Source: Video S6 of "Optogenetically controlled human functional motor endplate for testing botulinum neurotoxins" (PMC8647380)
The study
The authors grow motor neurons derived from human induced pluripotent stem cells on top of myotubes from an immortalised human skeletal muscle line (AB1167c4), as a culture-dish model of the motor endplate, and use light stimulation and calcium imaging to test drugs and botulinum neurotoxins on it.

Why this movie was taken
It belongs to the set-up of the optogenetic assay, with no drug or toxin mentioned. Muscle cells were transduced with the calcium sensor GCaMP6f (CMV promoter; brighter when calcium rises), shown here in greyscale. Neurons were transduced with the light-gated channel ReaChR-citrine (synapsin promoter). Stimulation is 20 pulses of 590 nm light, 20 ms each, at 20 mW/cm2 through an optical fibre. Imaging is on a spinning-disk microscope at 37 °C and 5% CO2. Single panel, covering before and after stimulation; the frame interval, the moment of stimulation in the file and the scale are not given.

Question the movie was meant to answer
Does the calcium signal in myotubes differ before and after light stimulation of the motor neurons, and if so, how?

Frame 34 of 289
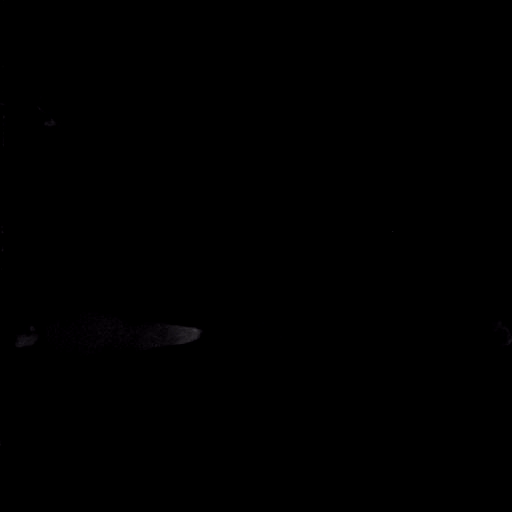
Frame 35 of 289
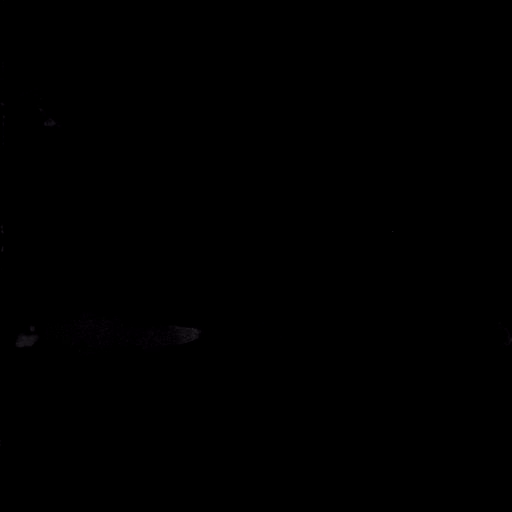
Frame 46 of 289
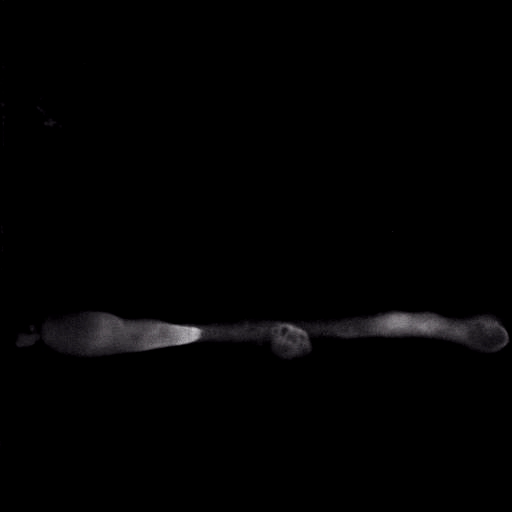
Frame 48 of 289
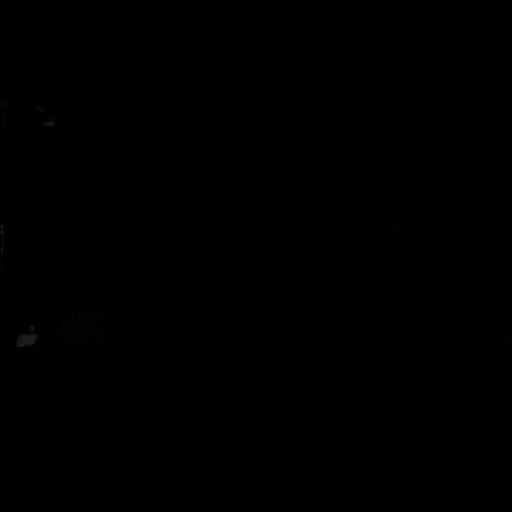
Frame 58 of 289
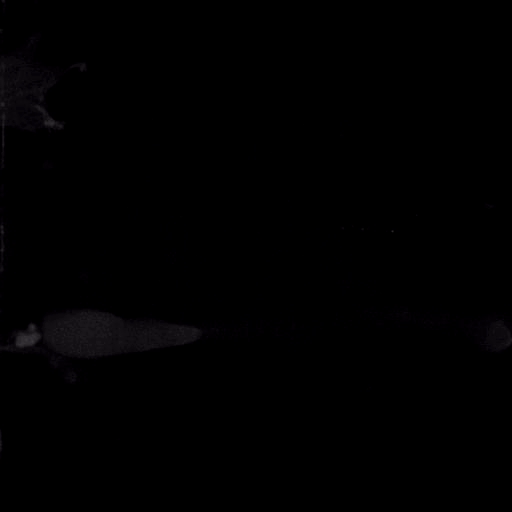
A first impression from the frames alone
The muscle is blanked out only before the caption, and rises leak out past the blank's borders. Seen: in frames such as 61, 71, 76, 90, 98, 104 and 105 the muscle is missing while the branched cell and specks remain. The full line is visible at 109 and in every later frame shown. At frame 61 the end cell's exposed edge is lit and a faint thin line also appears where the upper margin of the far stretch should lie, so two separate parts of the muscle seem active in one hidden frame. Inference: hidden rises involve more than the end cell, and the baseline looks quieter than it was. This biases the before/after comparison the movie was made for. The cause is unknown: acquisition, masking, rendering or encoding are all possible. The exact first blank frame is approximate.

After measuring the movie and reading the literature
Black box hides muscle flashes before light pulse
In this one supplementary movie a black rectangle covers the muscle fibre in 60 of the 108 frames before the light-pulse caption and in none of the 181 after, and flashes spilling past its edges show that the fibre was active in some of the hidden frames, so the baseline looks quieter than it was.

This movie is meant to show how often a human myotube flashes with calcium before and after light drives its motor neurons. What cannot be tested comes first: the raw stack is unavailable, so the origin of the blanking is inferred, and the paper's own trace agrees only partly with what follows.

Before the caption the fibre is blanked in 60 of 108 frames, in 11 runs; afterwards in 0 of 181. In the later runs the blank is a rectangle filled with zeros, with repeating borders one pixel sharp that ignore codec blocks, and even the resting glow is gone while the branched cell stays bright. A box laid over finished images explains this; a quiet muscle or a shutter fault does not. Before frame 58 a raised black floor makes the run borders less certain.

The box leaves uncovered a strip of the end cell and a sliver of the far stretch's upper margin. The end-cell strip flashes at 11 masked frames. In the six where the sliver can be read, it flashes too in five (61, 69, 77, 89, 107), well above 28 quiet frames; at 98 it does not, and that rise is not claimed. The five earlier rises rest on one strip. When nothing is covered, the fibre rose at 39 of 39 edge peaks, consistent with fast whole-cell calcium responses in other myotubes. Whole-fibre activity behind the box is therefore likely for five rises and possible for the rest.

The baseline looks quieter than it was. Visible rises go from 4 in 51 frames to 21 in 83, about threefold. On the edge strip, which sees past the box, it is 9 against 20, 1.37-fold with an interval of 0.59-3.4 (p=0.57). In this single fibre the size of the light effect is thus undetermined; it is neither refuted nor confirmed. Placement of the box on rises is not demonstrated (p=0.12-0.29), and motive is untestable.

The text read and the figures seen do not mention the box. Fig. 3d seems to plot this recording: 10 of 10 visible baseline events match. But it never drops in blanked frames, lacks 8 of 11 leaked rises, and disagrees on peak size and stimulation time. That conflict lowers my confidence and only original data can settle it.

Blanking is absent from 2 of 2 other movies opened, one from the same assay. This is a presentation artefact of one movie, worth correcting, with no new biology.

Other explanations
1. Fibre quiet in the blanked frames, about 10%. For: in the Fig. 3d trace 8 of 11 leaked rises have no peak nearby (16, 40, 44, 53, 61, 77, 89, 98); 2 have only small peaks (57, 108) and 1 a substantial shoulder (69). Against: resting glow also vanishes; two exposed parts light up together in 5 of 6; no edge-only peaks when uncovered.
2. End cell firing alone, about 7% overall, more likely for frame 98. For: frame 98. Against: 5 of 6 with the far margin; 39 of 39 when uncovered.
3. Line at frame 61 an encoding artefact, about 5%. For: 3-4 pixels high, and compression residue lies near those rows. Against: sits on the fibre's margin bulge, more than ten times the maximum of 28 quiet frames, recurs in 4 other hidden rises.
4. Codec fault or skipped blocks, about 5%. For: black floor before frame 58, grid-aligned residue. Against: borders off grid, repeated, sharp, with bright pixels up to them.
5. Shutter, laser or camera fault, about 2%. Against: branched cell stays at about 6.3 in blanked and open frames.

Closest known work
PMC8647380 (opened), the source, is nearest: same recording, baseline oscillations, light-evoked increase. New here: the box, and the rises leaking around it.
PMC5593883 (opened at passages): light on a small patch of a C2C12 myotube raises calcium in the whole cell in under 25 ms. Same: a local rise means a whole-cell rise. Differs: mouse line, channel in the muscle itself, no neurons, no masking.
PMC11222430 and PMC8442926 (search results only, not opened): related human neuromuscular cocultures. No correction notice found (titles and abstracts only).

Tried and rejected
Mask placed on rises: not shown (time-shift p=0.12 and 0.29); the Fisher p=0.036 is not relied on, as neighbouring frames are not independent. Frequency change on the edge strip: not significant (p=0.57). Whole-fibre reading of frame 98: dropped. Edge strip as perfect detector: no, it misses 3 of 42 and is weak at frame 148. First regions of interest had wrong rows and were redone; figure crops in checks missed the baseline and were redone. The block test flags all of frames 1-57 of S6 because of the black floor, so runs were taken from the witness cell. /data/other7 was not examined.

